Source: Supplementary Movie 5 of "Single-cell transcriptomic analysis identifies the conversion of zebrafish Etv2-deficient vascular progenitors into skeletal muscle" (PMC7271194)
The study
The authors study Etv2, a transcription factor known as a key regulator of blood vessel formation. They use a zebrafish line, etv2ci32Gt, in which Gal4 is inserted into the etv2 gene. The insertion interrupts the coding sequence and also drives UAS:GFP in cells that switch on etv2. They combine single-cell RNA sequencing with imaging of embryos carrying one or two copies of the insertion.

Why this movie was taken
It follows labelled cells over time in a homozygous embryo (etv2ci32Gt-/-; UAS:GFP), which lacks working Etv2; heterozygous embryos were filmed for comparison. Green is GFP, marking cells in which the etv2 locus is or has been active. At this age, vascular and blood progenitors normally lie in the lateral plate mesoderm on both sides of the body. Single panel, time-lapse, dorsolateral view, anterior to the left, starting at the 9-10-somite stage. The genotype is printed in the first frame. Frame interval, total duration and scale are not given.

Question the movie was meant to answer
Where do the GFP-positive cells go, and what becomes of their position, shape and number, when Etv2 is missing?

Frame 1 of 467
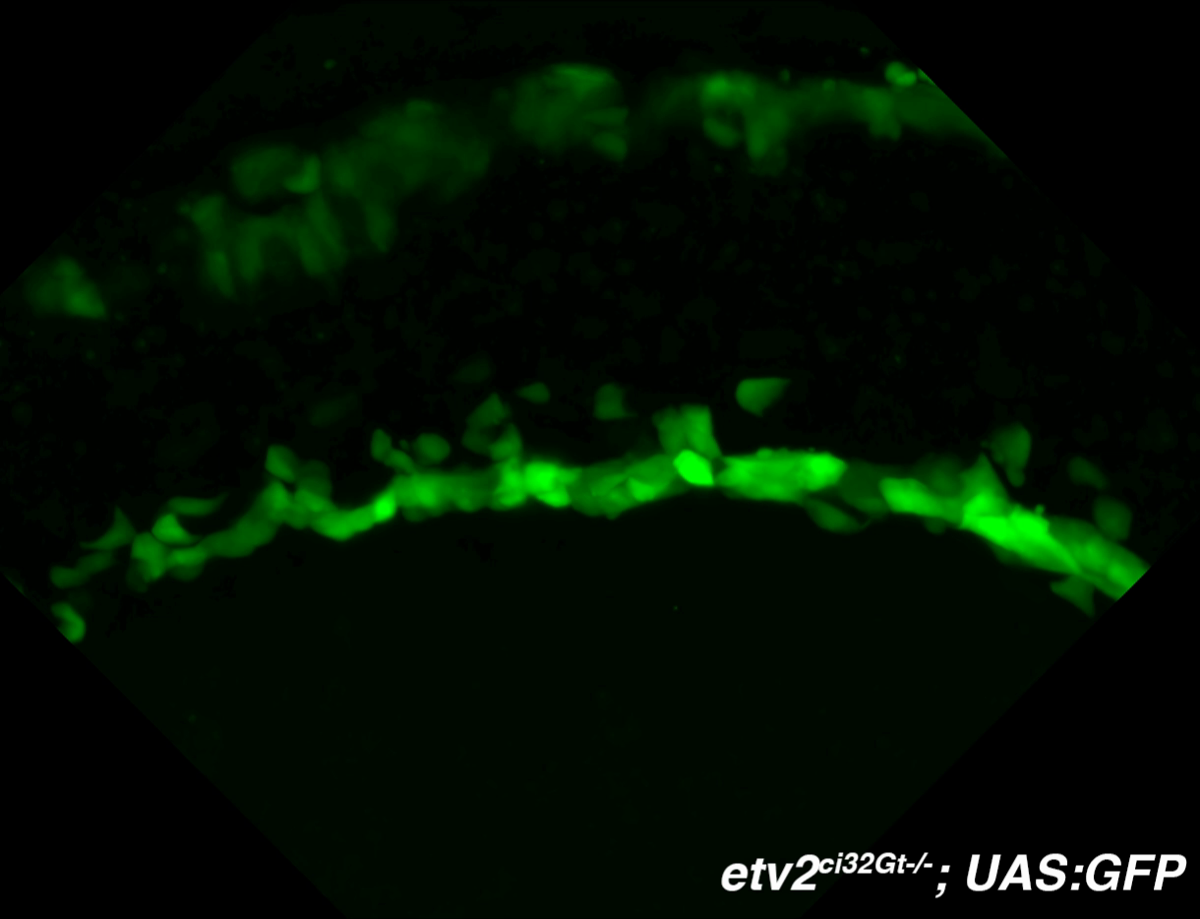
The labelled cells are mesodermal progenitors that have switched on the etv2 locus. Normally these arise in two strips of lateral plate mesoderm flanking the body axis. Etv2 turns on endothelial genes, and angioblasts then migrate beneath the somites to the midline to build the axial vessels, while neighbouring cells produce blood. In this homozygote the Gal4 insertion disrupts Etv2 but still reports that the locus was activated. Because GFP outlasts transcription, it also works as a short-term lineage marker, so the movie can ask what these cells do without the factor that normally directs them into vessels.

At the start, the progenitors have been specified and positioned without working Etv2: a nearly continuous, tightly packed band follows the yolk border, presumably the near-side lateral plate. Opposite it lies a fainter, patchier strip, probably the contralateral population lying deeper and out of focus, although some of its columnar cells could sit in other mesoderm. The embryo's axis between them is mostly unlabelled. A few dimmer, separate cells, rounded or angular, sit just medial to the near band. They may be starting to migrate or may simply be scattered; one frame cannot tell. GFP varies between neighbours, probably reflecting differences in the timing or level of Gal4 expression.

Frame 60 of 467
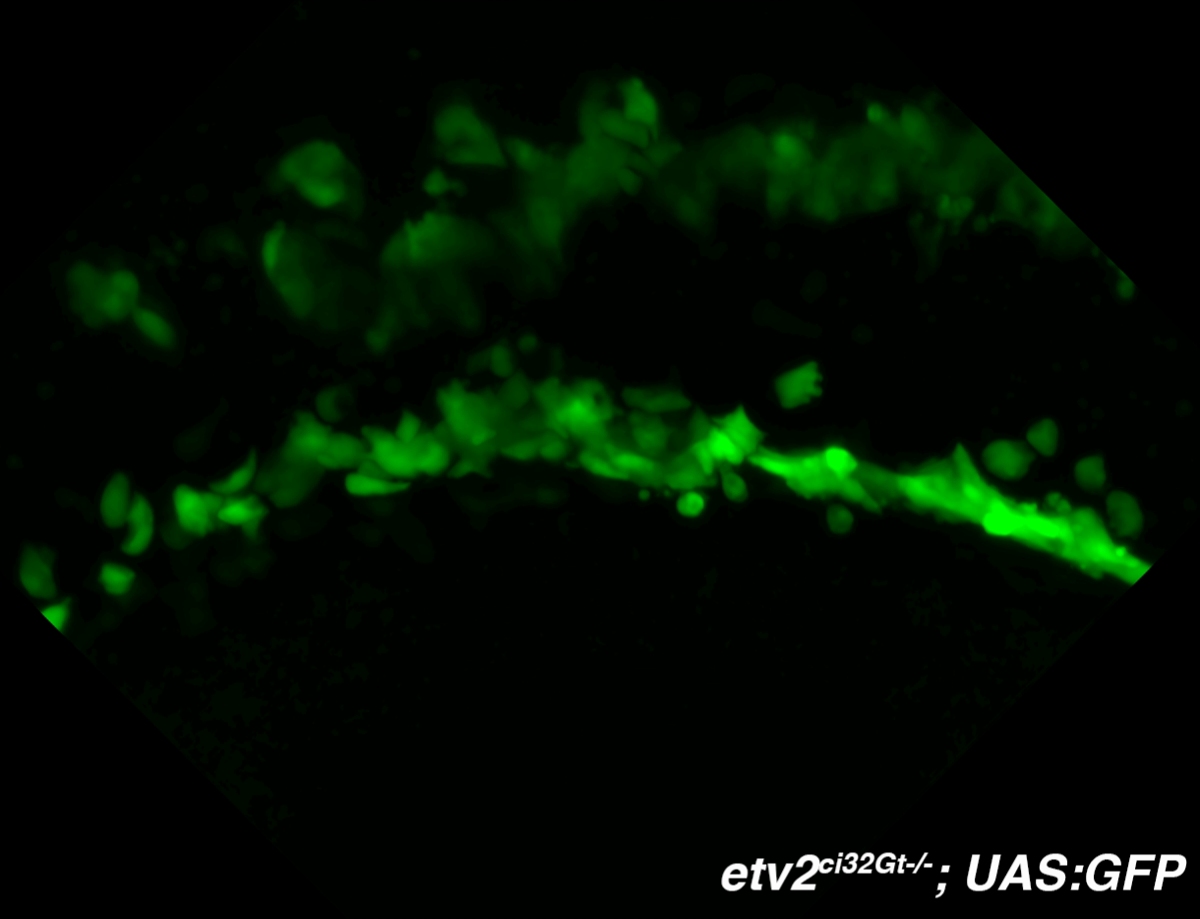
The mutant progenitors are mobile, but they are not moving as one sheet. Along the anterior and middle part of the near band, cells gradually lose their tight alignment and spread medially, so the narrow cord becomes a loose, several-cell-deep cluster, while the most anterior cells separate. The posterior stretch stays compact and strongly GFP-positive, perhaps because it is developmentally younger or contains more blood-fated cells.

The two strips also draw closer: the gap between them narrows by more than half in the anterior and middle trunk but by only about a third posteriorly. Etv2 therefore seems dispensable for this early approach, though general tissue convergence or embryo rotation could carry the cells passively. No organised midline cord has formed, and one isolated medial cell has barely advanced despite its now ragged edge.

Cell breakdown has already begun. On the inner edge of the posterior far strip, a compact, bright rounded cell gives way by about frame 40 to two tight clusters of small bodies, which then scatter; apoptosis fits this better than division. On the near side, several posterior outlying cells round up, and rounded cells with small fragments now lie on the yolk side of the band, their fate not yet visible.

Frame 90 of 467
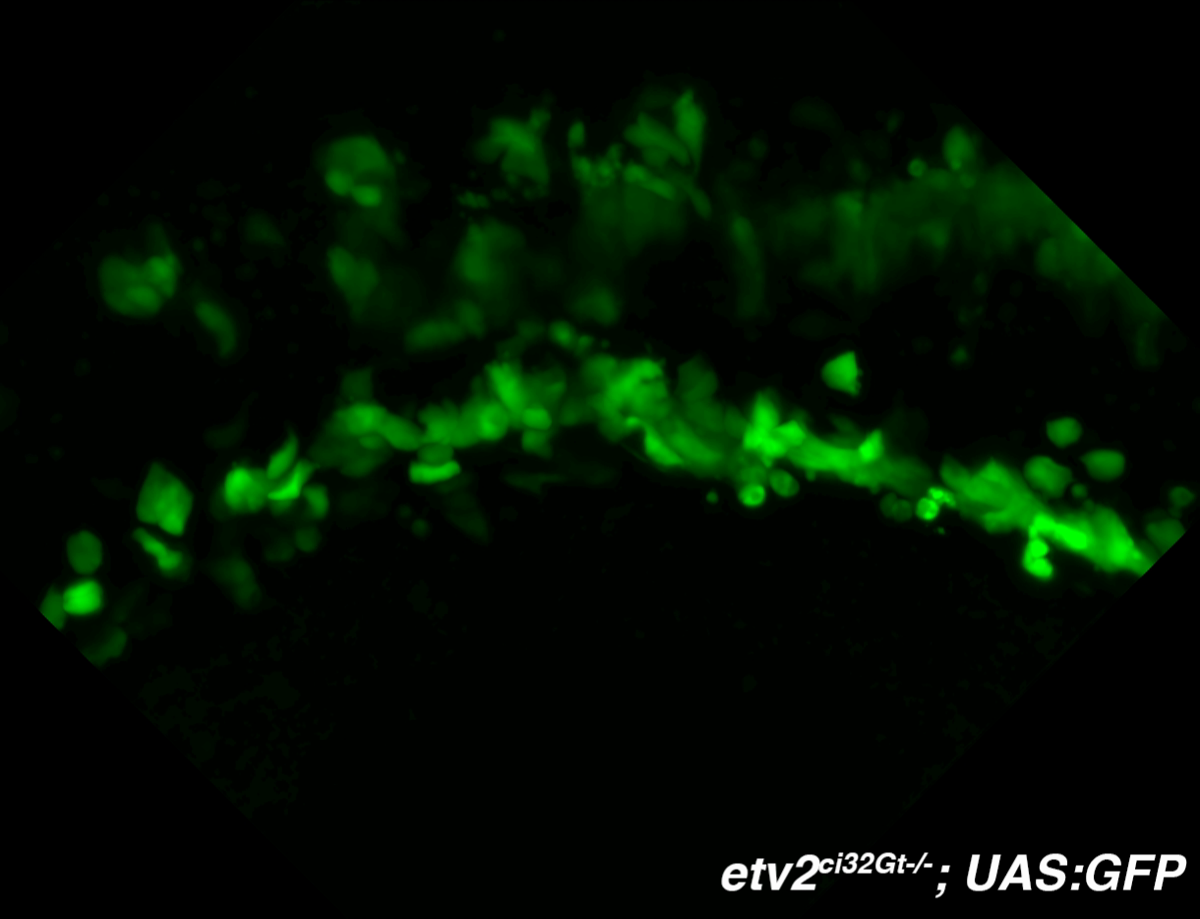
The mutant progenitors are still losing cohesion rather than assembling vessels. The posterior part of the near band, compact until now, loosens: a thin, weakly labelled stretch opens in it, and bright rounded cells bulge out on its yolk side. One of these, near that stretch, appears as a smooth sphere and then gives way to smaller bright bodies, while another nearby persists but looks ring-like. Fragmentation favours death for some of these cells, although division or blebbing remains possible without a death marker. New clusters of small round bodies also appear in the middle of the far strip, so breakdown continues on both sides.

The isolated medial cell rounds up and turns angular again, so its cortex is active, yet it keeps its distance from the band. Its posterior shift is shared by neighbouring labelled cells and is mostly tissue or embryo movement.

The far population is separating into two. A deeper, diffuse sheet advances toward the axis, roughly halving the posterior gap, while sharper, probably more superficial clumps stay lateral. Between sheet and near band, a few small rounded and elongated cells line up near the midline. Some medial movement therefore continues without Etv2, but no midline cord forms.

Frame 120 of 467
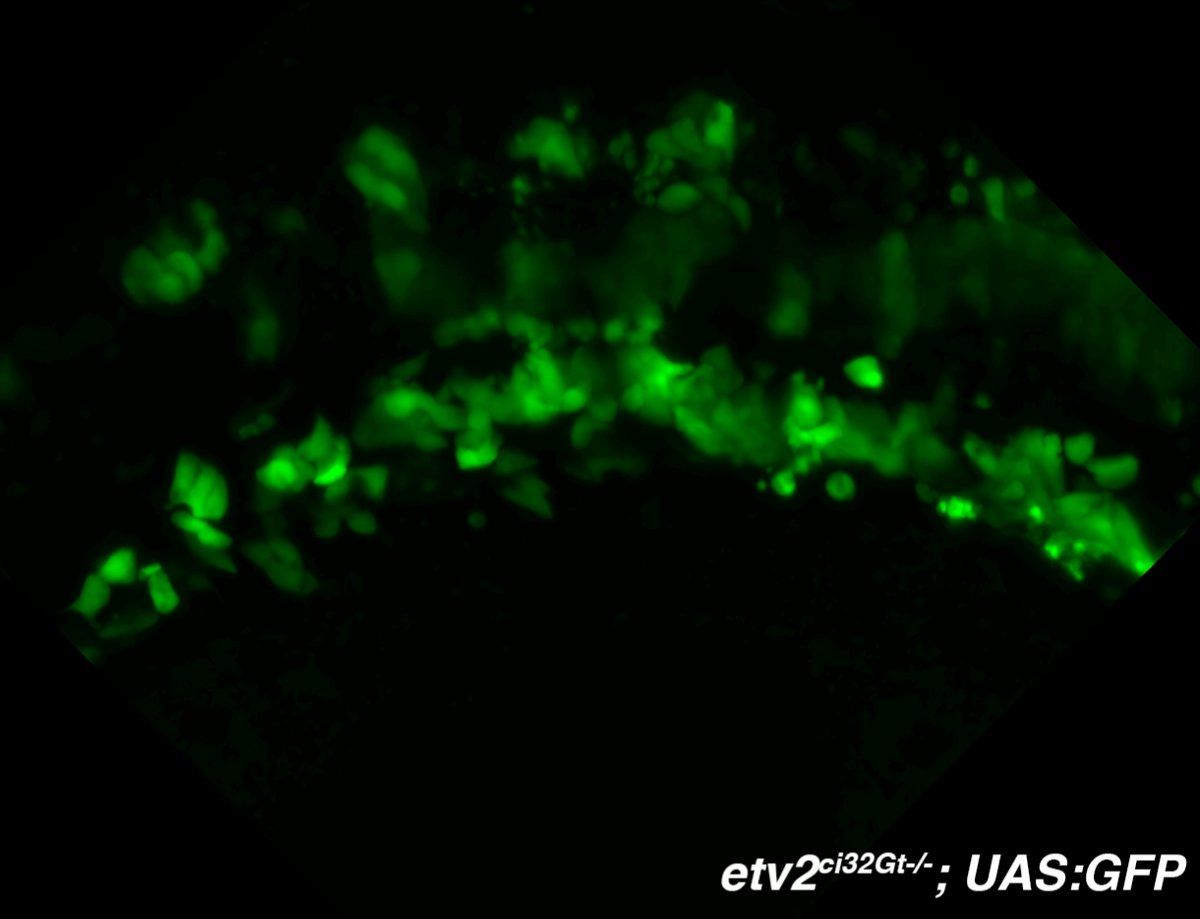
Two responses now run side by side in the mutant progenitors: some fragment, while others still move medially. On the yolk side of the posterior band, the bright rounded cells break early in the interval into tight clusters of small bright bodies that do not round up again as paired daughters. That strengthens the case for apoptosis over division. It is not uniform: one neighbouring sphere stays intact, while new bright pieces appear between its partner and the band. Small bodies also persist in the far strip.

The surviving posterior band broadens and sends uneven, finger-like cells medially. The isolated medial cell briefly extends a thin process toward the band, then withdraws it, so it can still protrude without migrating productively.

The far population's deep sheet crosses most of the remaining gap and comes to lie almost against the near cells, leaving its lateral clumps behind. Where the two sides meet in the middle trunk, the row of small cells lengthens into a broken chain. Cells from both sides thus probably reach the midline region without Etv2, but the chain is beaded and does not resemble a continuous vascular cord.

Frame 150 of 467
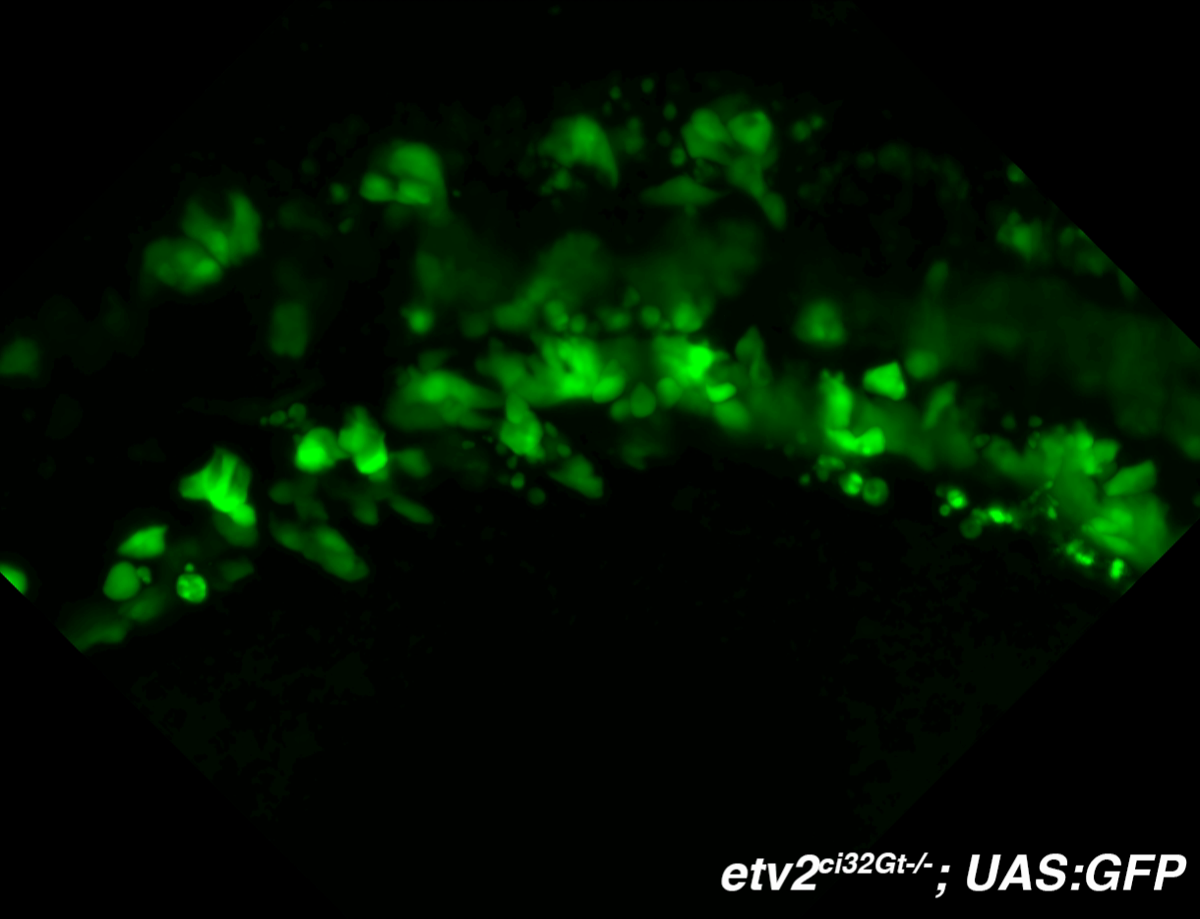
Cell breakdown is becoming widespread among the mutant progenitors, now including the anterior group. There, a rod-shaped cell rounds up early in the interval, shedding small pieces, then persists as a mottled sphere without producing two daughters. Apoptosis fits best. A phagocyte packed with GFP-positive remains could look similar, but is less expected, since primitive myeloid cells are lost in other etsrp/etv2-deficient embryos [PMC2654924]. On the yolk side of the mid-band, another cell elongates, becomes spiky, then is surrounded by small round bodies. Posteriorly, fragment clusters spread into a broken line along the yolk border, and more small bodies surround the far-strip clumps. Loss of Etv2 may remove a survival programme, but lost neighbour contacts could contribute, and nothing in the movie reports the cause.

Surviving cells can still change shape: some in the far strip become spindle-like. The row between the strips, however, resolves into separate rounded cells rather than a cord, suggesting that reaching this region is not enough for vascular assembly. The isolated medial cell remains angular and drifts posteriorly with the tissue.

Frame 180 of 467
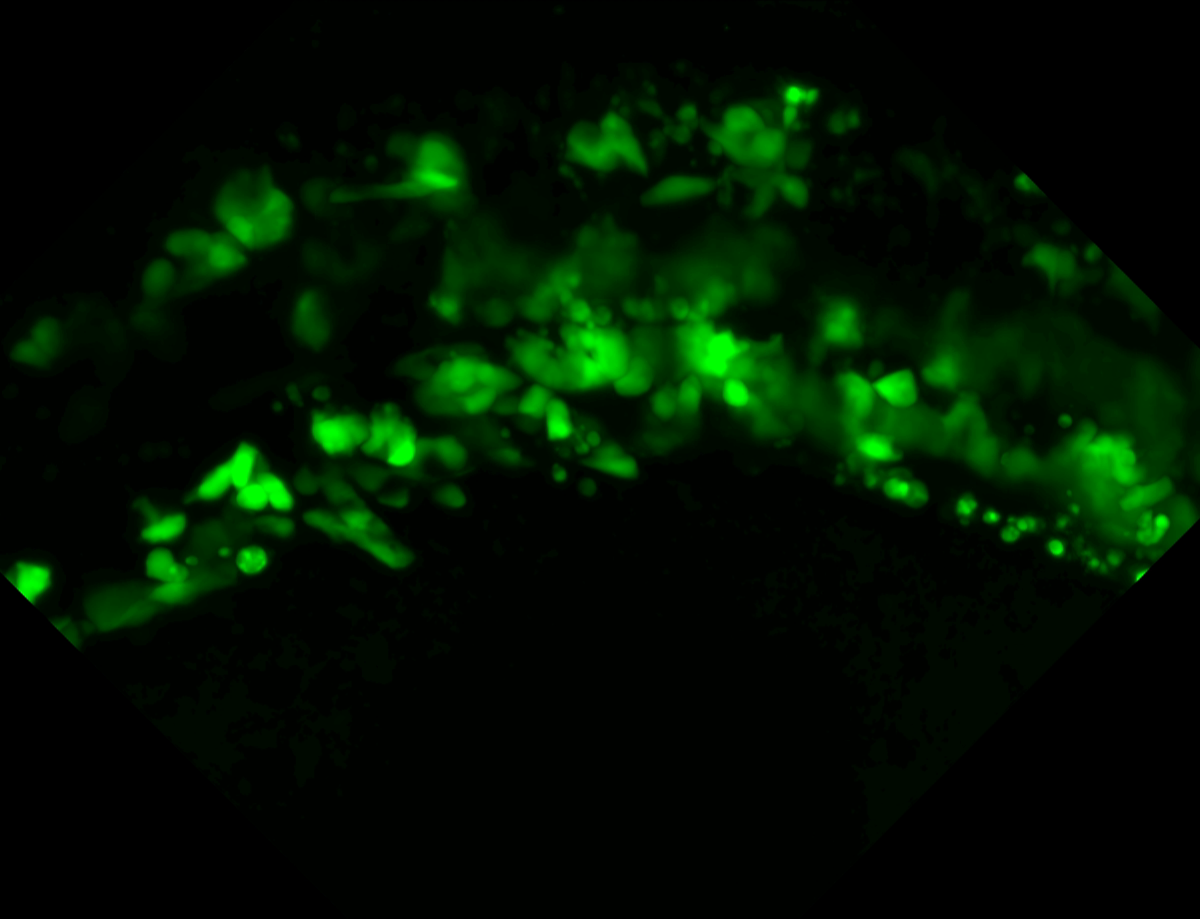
Surviving mutant progenitors are elongating individually along the body axis, while others continue to break down. In the anterior far strip, a short cell beneath a clump flattens, then late in the interval sends a long, thin process anteriorly. On the yolk side of the anterior near band, a broad cell mass resolves into narrow, parallel spindles. Angioblasts also elongate, but these cells remain scattered rather than joining end to end. In zebrafish, forced Etv2 can turn fast muscle cells into endothelium [PMC3708712], so losing it might permit the reverse, a muscle-like switch; shape and GFP alone cannot establish it.

A compact anterior cluster opens into distinct cells, consistent with weak cohesion. Posteriorly, irregular remains along the yolk border become a row of separate round bodies, and a bright knot appears late at the outer edge of the far strip, suggesting continued death. The mottled anterior sphere persists without dividing. The formerly isolated medial cell now almost touches a band cell at a pointed tip, but this pair forms no cord.

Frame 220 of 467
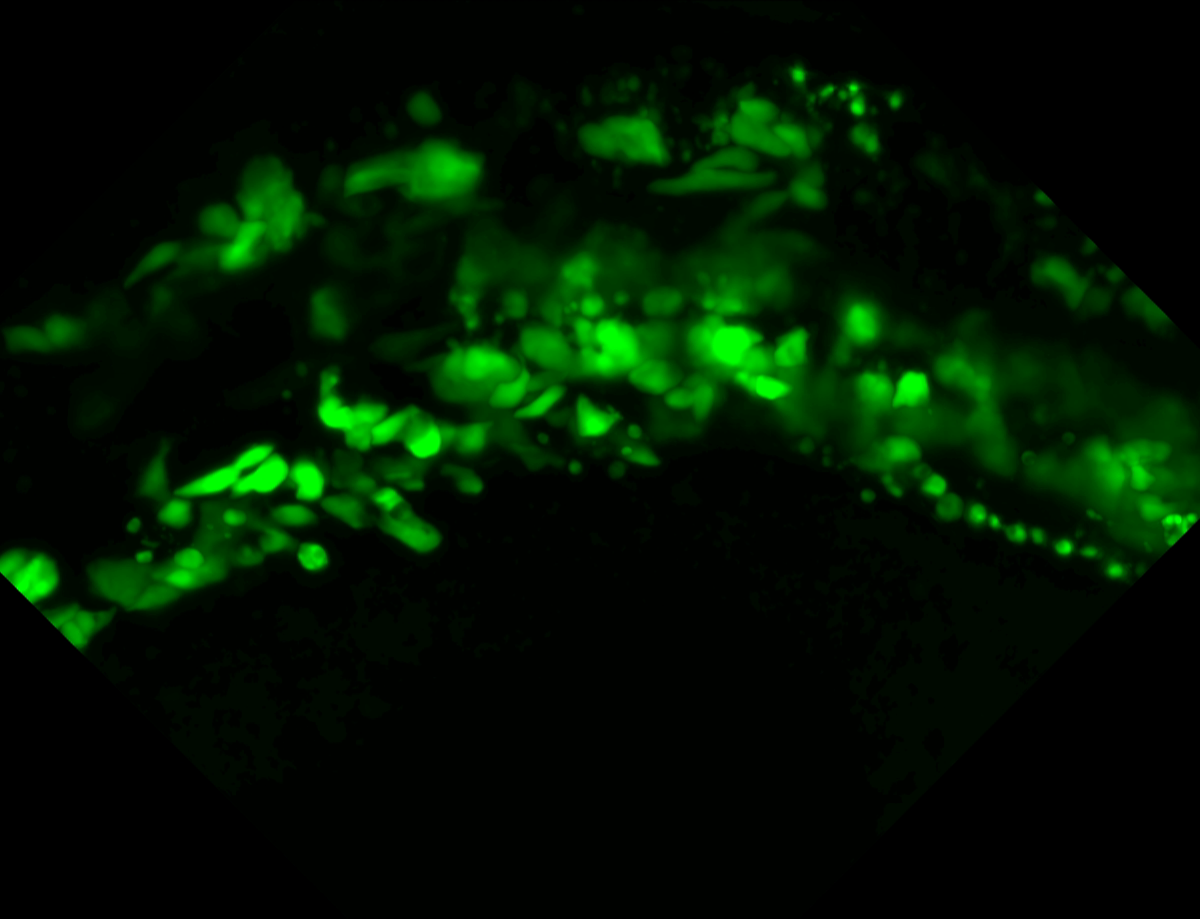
Several surviving mutant progenitors are becoming long, axis-aligned cells, and the clearest are in the far strip. In its middle part, a short spindle lengthens by well over half and slender neighbours line up beside it. Further forward, the cell that sent out a thin process thickens along that extension into a broad block. Parallel cells without an evident tube or joined cord fit muscle-like differentiation better than vessel assembly, so the fate-switch idea gains support, though it still needs a muscle marker.

Elongation is not always lasting. Near-band cells bunched anteriorly stretch into side-by-side spindles, while the parallel spindles on their yolk side become shorter and more irregular. A neighbouring cluster sends a small knobbed protrusion medially, showing that some cells remain motile.

Death probably continues: at the anterior edge, a pair of rounded cells gives way at the end of the interval to scattered small bodies, the far strip's bright knot scatters too, and posterior remains form a beaded line, perhaps confined along the yolk surface. The mottled sphere persists undivided, and the medial cell still joins no cord.

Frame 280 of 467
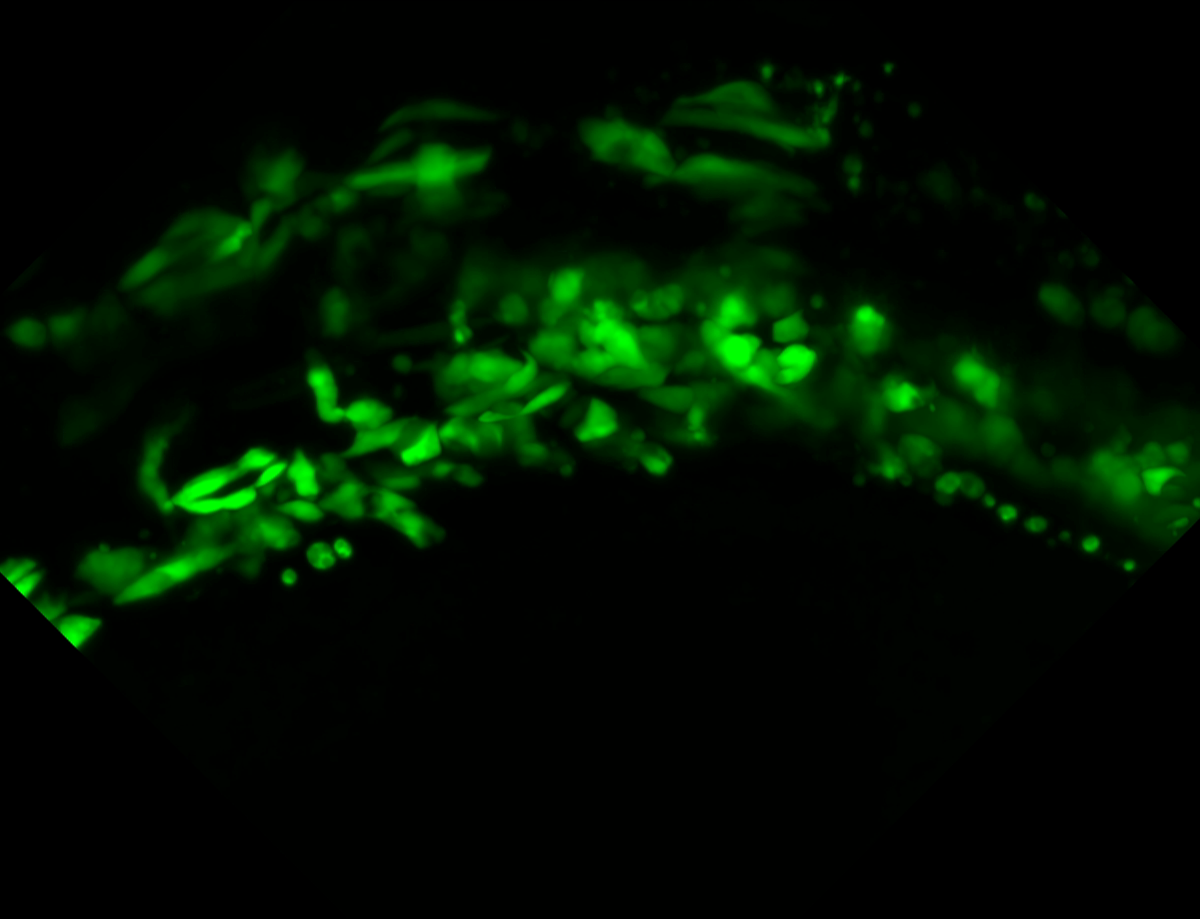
Elongation is now the dominant behaviour of the surviving far-strip cells, strengthening the case for a muscle-like fate. A mid-strip clump resolves into stacked, parallel fibre-like cells, and an anterior round cell stretches late in the interval into a thin spindle. These cells lie in separate groups of similar length, as expected of fibres confined within somites, although no somite borders or muscle markers are visible.

The near band stays more plastic. Anteriorly, a triangular cell extends into a long curved process, while bunched neighbours become strap-like and enclose a narrow unlabelled slit. This could be an early attempt at vessel-like arrangement, but an ordinary gap between poorly cohesive cells is as likely. On their yolk side a long spindle re-forms.

The mottled sphere acquires small round companions that shift around it, fitting shed fragments or a phagocyte among debris. Beads along the posterior yolk border become fewer and farther apart, probably through clearance or dispersal. Between the strips, cells remain a rounded cluster without a continuous cord.

